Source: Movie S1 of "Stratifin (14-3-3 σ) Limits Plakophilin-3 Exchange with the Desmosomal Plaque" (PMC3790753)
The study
Desmosomes are cell-cell adhesive junctions of epithelia, and plakophilin-3 is a component of their cytoplasmic plaque, also found in the cytosol. The authors study stratifin, a plakophilin-3 binding partner, and test whether it affects plakophilin-3 dynamics, adhesion and migration in cultured human A431 squamous carcinoma cells.

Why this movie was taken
It is the control for a fluorescence recovery after photobleaching (FRAP) experiment; a companion movie shows cells with shRNA against stratifin. These A431 cells express plakophilin-3/GFP (green) and a control shRNA. GFP at one cell-cell border is photobleached with a laser and then followed; the bleached border is not marked in the two frames supplied. Single panel. Methods state z-stacks every 10 s for 15-20 min after bleaching, deconvolved and collapsed into projections; no clock is printed, and whether pre-bleach frames are included is not stated. Scale bar 10 µm.

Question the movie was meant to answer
After bleaching at a cell-cell border, does the plakophilin-3/GFP signal there change over time, and if so how much and how fast?

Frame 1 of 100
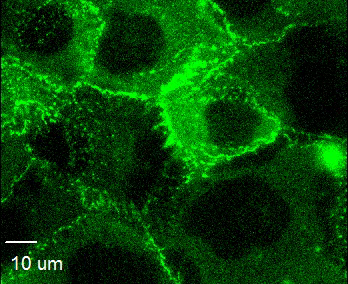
These A431 carcinoma cells form an epithelial sheet held together partly by desmosomes, where cadherins from neighbouring cells bind each other and a cytoplasmic plaque anchors them to keratin filaments. Plakophilin-3 sits in that plaque, clustering its partners, and also exists as a cytosolic pool. Both pools are visible here: plakophilin-3/GFP lines the cell-cell borders as beaded, discontinuous streaks, as expected for separate junctional plaques, while a diffuse haze fills the cytoplasm and the nuclei stay largely dark. Expression varies, with the central cell much brighter than its neighbours. Its border with the dim cell beside it carries short spikes, probably interdigitating membrane or plaques aligned with filaments pulling on the junction.

Bleaching destroys fluorescence but should leave the proteins and the junction in place, so any later return of signal would report unbleached plakophilin-3 arriving from the cytosol or adjacent membrane and exchanging with bleached molecules. Stratifin, which binds plakophilin-3, is presumably at normal levels in these control cells, so this is the baseline turnover. Several borders are faint or broken, but weak expression could explain that as well as bleaching. I cannot tell which border was targeted, or whether this frame precedes the laser pulse.

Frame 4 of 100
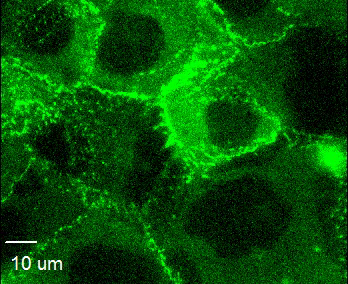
The junctions hold steady over this interval, about 30 s if each frame is one 10 s stack. Plakophilin-3/GFP keeps much the same beaded pattern along the borders, and the spikes on the central cell's edge persist, as expected for plaques anchored to keratin and clasped to a neighbour's. A steady pattern does not mean the molecules are fixed, because plakophilin-3 could be binding and leaving at equal rates without altering total fluorescence. Only a bleached population would reveal that exchange.

No border suddenly darkens, so I see no laser pulse here, and no faint border clearly refills. The cytoplasmic haze looks slightly brighter, but so do the nuclei, so a small focus or signal-level shift is likelier than new protein. The fine strands between the central cell and its neighbour shift slightly, probably from membrane movement. Whether bleaching has already happened remains open; if it has, recovery is too small to recognise yet.

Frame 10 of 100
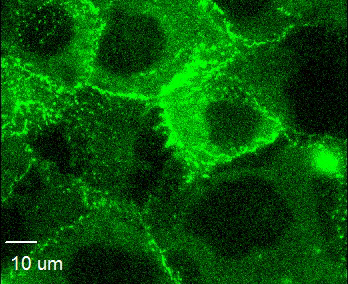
The sheet's junctions and even its less anchored structures hold still. Over about a minute, if each frame is one 10 s stack, the beaded plakophilin-3/GFP borders and the central cell's spikes stay in place, as expected for plaques gripped by two cells and tied to keratin. The small puncta over the upper-left cell's nucleus also keep the same arrangement, including a short row near its middle. They are probably clusters at the cell's upper surface, seen through the projection; if so, they stay put without a neighbour to grip, perhaps held by cortex or keratin beneath. The fine strands at the central cell's tip change little over this interval.

The exception is the intense, blurred body nearby, which drifts a little under 2 µm, sliding past the central cell's tip over the large cell below. It may be a rounded, strongly expressing cell or part of one; its motion says nothing about junctional exchange.

I still see no abrupt bleaching and no border steadily regaining signal, so turnover cannot yet be estimated. Recovery, if under way, is too slow or small to distinguish here.

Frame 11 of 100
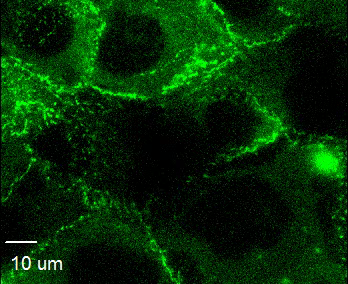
The laser pulse falls between these frames, making plakophilin-3 along the central cell's spiky border with its dim left neighbour non-fluorescent. The proteins and adhesion probably remain: adjoining junctions hold their positions, and no gap or retraction is evident. This shows frames 1-10 were pre-bleach, so the steadiness I described was baseline, not slow recovery.

The loss reaches well beyond the border. Most of the central cell's cytoplasm goes dark, leaving haze at its far corner, while the cell above keeps more of its own and the dim neighbour loses some near the border. A broad bleach zone probably contributes, along with mobile cytosolic plakophilin-3 mixing through it during the pulse. Beaded plaques survive along the upper border and far corner, standing out now that the haze is reduced. Cells far from the border also dim, by roughly a third to a half in their cytoplasm, and their nuclei dim too. A drop shared by every cell points to an imaging-level change more than to lost protein, so only the extra loss around the targeted border should be read as bleaching.

With much of the cytosolic pool bleached, fewer fluorescent molecules remain to refill the border, which could limit its recovery even if exchange is fast.

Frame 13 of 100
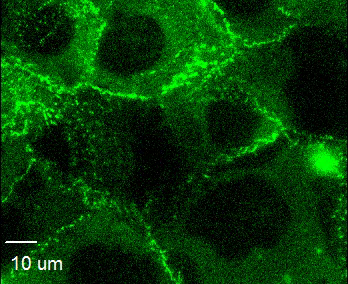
The central cell's cytosolic plakophilin-3 is redistributing through the bleached cytoplasm. Haze grades downward from the unbleached upper part of the cell alongside the nucleus, and over about 20 s, if frames are 10 s apart, the gradient extends faintly through most of the dark cytoplasm, nearly 20 µm away. The far corner that escaped the laser dims a little relative to other cells over the same time, as expected if its label is being shared out. Diffusion of surviving GFP-tagged protein fits that speed and direction; new synthesis would be too slow. The whole field also brightens considerably, even in nuclei and distant cells, so part of the rise is an imaging change; the bleached cytoplasm gains beyond that. Haze stops near the cell's left edge, as expected if the membrane confines it, and the dim neighbour's cytoplasm seems to refill separately from its own side.

The bleached border shows no recognisable return of beads or spikes. The cytoplasm beside its middle and lower stretches has regained only about a third of its pre-bleach level, so slow delivery and slow binding into the plaque are both still possible reasons for the lag, and a small junctional recovery could be hidden.

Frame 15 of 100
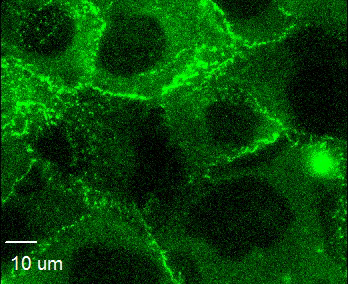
Fluorescent plakophilin-3 keeps spreading through the central cell's cytoplasm, but the change is smaller than the first rush: the haze beside and below the nucleus becomes slightly fuller and more even. This fits diffusion slowing as the concentration gradient flattens. The cell's left edge still limits the haze, and the dark band beyond it persists. Part of that band may be the neighbour's nucleus, which would exclude plakophilin-3 anyway, so its darkness need not mean failed recovery.

The bleached border still shows no clear beads or spikes, about 40 s after the pulse if frames are 10 s apart; at most a faint line hints at return just below the three-cell corner. The adjacent cytoplasm has regained only about 40% of its pre-bleach level, so the border is drawing on a pool that is itself still filling. A lag this short therefore cannot yet show that exchange at the plaque is slow. The unbleached far-corner plaques remain in place, while the flexible strands at the tip reshape slightly, so the sheet's adhesion looks undisturbed.

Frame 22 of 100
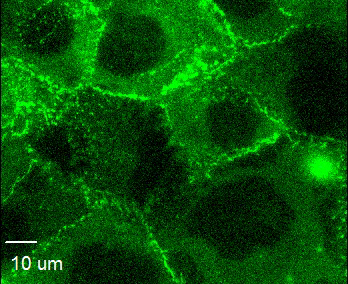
The bleached junction is now taking up fluorescent plakophilin-3. Along the central cell's left edge, a thin line returns just below the three-cell corner, with faint short spikes further down. This builds gradually, becoming recognisable about 60-90 s after the pulse if frames are 10 s apart. The central cell's lower border also becomes brighter and more continuous toward its bleached end. The cytoplasmic haze changes much less, so the label is concentrating at the membrane, as expected if cytosolic plakophilin-3 binds plaque sites vacated by bleached molecules.

Plaque turnover lags cytosolic diffusion only slightly: a large part of the junctional pool exchanges within a minute or two. The line is clearest near unbleached borders and the better-filled cytoplasm, so sideways movement along the membrane could also contribute. Recovery remains partial, with most of the border well below its pre-bleach brightness, probably limited in part by the depleted fluorescent pool.

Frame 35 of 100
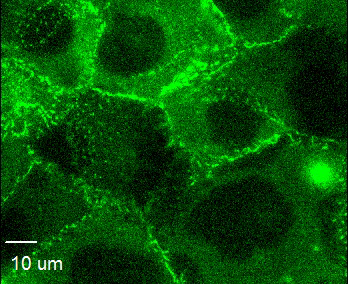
Plakophilin-3 keeps refilling the bleached junction, now at a slower pace than the cytosolic wave. The line below the three-cell corner becomes stronger and extends down the central cell's left edge, and short spikes and beads emerge along the middle and lower stretches. This is gradual through about 4 min after the pulse if frames are 10 s apart. The cytoplasmic haze changes little, so continued binding at junctional sites explains the border's gain better than further filling of the cell. Because signal returns as spikes on a similarly jagged edge, the junction's architecture probably persisted while its molecules exchanged.

Recovery remains incomplete and patchy. A less mobile plaque fraction could contribute, as could the depleted fluorescent pool; these frames cannot separate them.

The bleached end of the lower border becomes clearer as two nearly parallel strands, perhaps overlapping membrane folds being relabelled or shifting. Elsewhere the junctions flex slightly but stay connected.

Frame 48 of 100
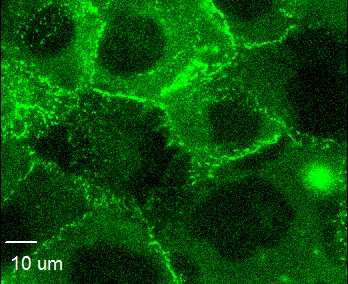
Plakophilin-3 exchange at the bleached junction appears to be approaching a plateau. From about 4 to 6 min after the pulse, if frames are 10 s apart, the line below the three-cell corner joins the upper border a little more smoothly and the short spikes further down stay visible, but any gain is small beside the earlier rise. The middle and lower edge remain patchy and well below their pre-bleach brightness.

The central cell's haze is nearly steady, and the far corner that escaped the laser has dimmed to match the bleached side, so cytosolic mixing is close to complete and delivery is unlikely to be what limits the junction now. The bleached spikes and beads sit at roughly half their pre-bleach brightness, and the cytoplasm beside them at a little under 60%. The two fractions are so close that a pool diluted by bleached molecules could explain most of the shortfall, leaving room for only a modest population held firmly in the plaque. Display clipping makes these figures approximate.

The sheet stays connected: the jagged edge keeps its shape while strands at the far tip flex, and the rounded bright body shifts slightly without disturbing nearby borders.

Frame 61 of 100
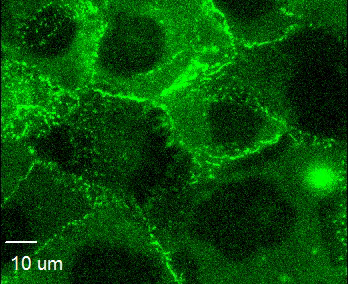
Plakophilin-3 exchange at the bleached junction has slowed further, but it may not have stopped. From about 6 to 8 min after the pulse, if frames are 10 s apart, the short spikes just below the three-cell corner become slightly more distinct. The middle and lower edge stay patchy, and the cytosolic haze shows no matching rise. The plateau I suggested may therefore be a slow tail, with some plaque-bound molecules leaving over many minutes, though a gain this small could partly reflect the spikes shifting in shape or focus.

The lower border's two strands draw into a smoother arc, so membrane rearrangement can alter local signal without new binding. On the dim neighbour's far side, the plakophilin-3-bearing strands and the ring-like loop beside them largely keep their form, shifting only slightly. They probably mark overlapping or folded membranes, and their persistence suggests that these contacts too are anchored over minutes. Straighter borders nearby hold their positions, and the sheet stays connected.

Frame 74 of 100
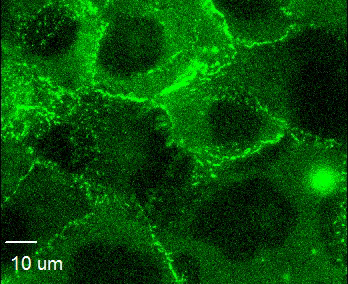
Exchange at the bleached junction is now nearly flat. From about 8 to 10.5 min after the pulse, if frames are 10 s apart, the short spikes below the three-cell corner change shape slightly, but plakophilin-3/GFP along the middle and lower edge remains patchy and gains nothing clear. The central cell's haze does not build either. The slow tail I suggested therefore gets little support by eye: any late binding is too small to separate from spike movement. Ongoing exchange could still be hidden if fluorescent and bleached molecules swap in balance, and slight bleaching from repeated imaging could mask a small gain.

Molecular turnover and membrane shape continue to behave separately. Where the central cell meets the cell above, a fairly continuous strand at the far end of their bright overlap becomes more beaded and looped, probably as folded membrane rearranges. The bright lower border, by contrast, flexes only slightly and stays continuous, so contacts remain intact.

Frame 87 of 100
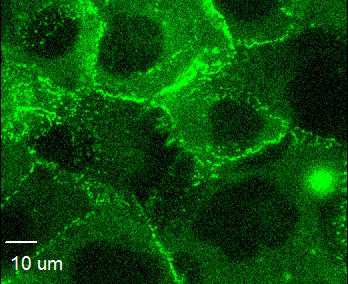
The bleached junction stays close to its plateau, and what changes is mainly the form of its contacts. From about 10.5 to 12.7 min after the pulse, if frames are 10 s apart, the short spikes along the central cell's left edge separate into a clearer comb reaching toward the dim neighbour. The edge between the three-cell corner and the middle stretch has been bowing slowly into the central cell, by about 1 µm since the 4 min mark, while the spike tips hold their places. The comb is therefore probably left spanning the contact as the membrane behind it recedes, with the tips still gripped by the neighbour. That explains the sharper spikes without a second phase of plakophilin-3 binding, although a slow trickle cannot be excluded. The stretch further down remains patchy, and the cytosolic haze does not build.

The thin border at the dim neighbour's far lower corner becomes more broken, but its beads stay about as bright, which suggests plaques spacing out or the membrane reshaping. Unbleached cytoplasm in most other cells holds nearly steady too, so imaging bleaching is probably too small to hide much recovery.

At the central cell's far tip, beaded strands keep rearranging while the lower border stays continuous, so adhesion appears intact.

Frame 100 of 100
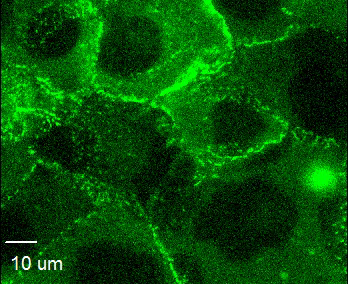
Plakophilin-3 at the bleached junction ends the movie near the plateau it reached earlier, with no late rise from about 12.7 to 15 min after the pulse if frames are 10 s apart. The comb of spikes along the central cell's left edge softens into short loops and its signal slips back to the earlier level, supporting my caution that its sharpening was shape, not new binding. Borders far from the bleach stay almost as sharp as before, so local movement of this contact explains the change better than a loss of focus. The edge behind the spikes remains bowed into the central cell.

Overall, cytosolic plakophilin-3 spreads within tens of seconds, and the junction follows closely: about half of its eventual gain arrives by roughly 50-80 s and most by 3-4 min, with little change after 6 min. Spikes and beads end at about half their pre-bleach brightness, near the just under 60% reached by the cytoplasm around them. This fits a largely exchangeable junctional pool drawing on diluted label, with at most a modest stable part; corrected measurements across many borders would be needed for a true mobile fraction. Loops beyond the central cell's tip keep flexing, yet no contact visibly opens: molecules can turn over while adhesion persists.

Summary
Desmosomes hold these A431 cells together, with plakophilin-3 in their cytoplasmic plaques and in a diffuse cytosolic pool. Times assume 10 s per frame. Through frame 10, junctional plakophilin-3/GFP kept a steady pattern. Between frames 10 and 11, the laser erased it along the central cell's left border and from much of that cell's cytoplasm, with no gap opening. Surviving cytosolic plakophilin-3 then spread through the cell as diffusion would: half of its return came by about 40-45 s, and the unbleached far corner dimmed until it matched the refilled side by about 6 min. The junction followed closely. A thin line was recognisable at roughly 60-90 s, clearest near the three-cell corner, and spikes and beads strengthened until about 3-4 min. Little was gained after about 6 min. Because label returned at the same spikes, individual molecules probably exchanged within a lasting junction. The bleached edge later bowed about 1 µm into the central cell, but no visible border parted.

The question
Yes, the signal changes: plakophilin-3/GFP returns partially to the bleached border. Frames 10-11 show the loss, frames 11-22 most of the gain, frames 22-35 a slower rise, and frames 48-100 a near-plateau. In this one cell, spikes and beads recover to roughly half their pre-bleach brightness, with half of that gain by about 50-80 s. The surrounding cytoplasm recovers to a little under 60%, so dilution by bleached molecules could explain most of the shortfall, and incomplete recovery does not prove a large immobile pool. These figures are approximate: brightness is clipped in places, the whole field dims at the pulse and returns over about 100 s, and the spikes move. Imaging bleaching appears small. The movie gives a timescale of one to a few minutes, but a mobile fraction needs corrected data from many borders, and this control alone cannot show what stratifin does.

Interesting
1. The returning line is clearest near the three-cell corner, although beads further down regain a similar share of their earlier brightness. Unbleached neighbouring junctions may supply plakophilin-3 along the membrane, or this stretch may simply lie nearer cytosolic label. The pattern is fairly clear, the cause uncertain. Bleaching small mid-border and corner spots, with flanking borders bleached or spared, would separate these.

2. The bleached edge slowly bows into the central cell while the tips of its spikes hold their places (frames 35, 61, 87), so the spikes come to stand out as a comb. The tips may be desmosomes gripped by the neighbour while the membrane between them is pulled or pushed back. I am fairly confident of the movement, not of the force. Imaging keratin and a membrane marker together, with and without reduced contractility, would test this.

3. Puncta persist over the upper-left cell's nucleus and largely keep their arrangement for the whole movie. They may be plakophilin-3 clusters on the upper surface without a neighbour's support, held by cortex or keratin, or anchored cytoplasmic particles. Their presence and stability are clear, their identity a guess. Side views with desmoglein staining would locate them; FRAP would compare their turnover with junctions.

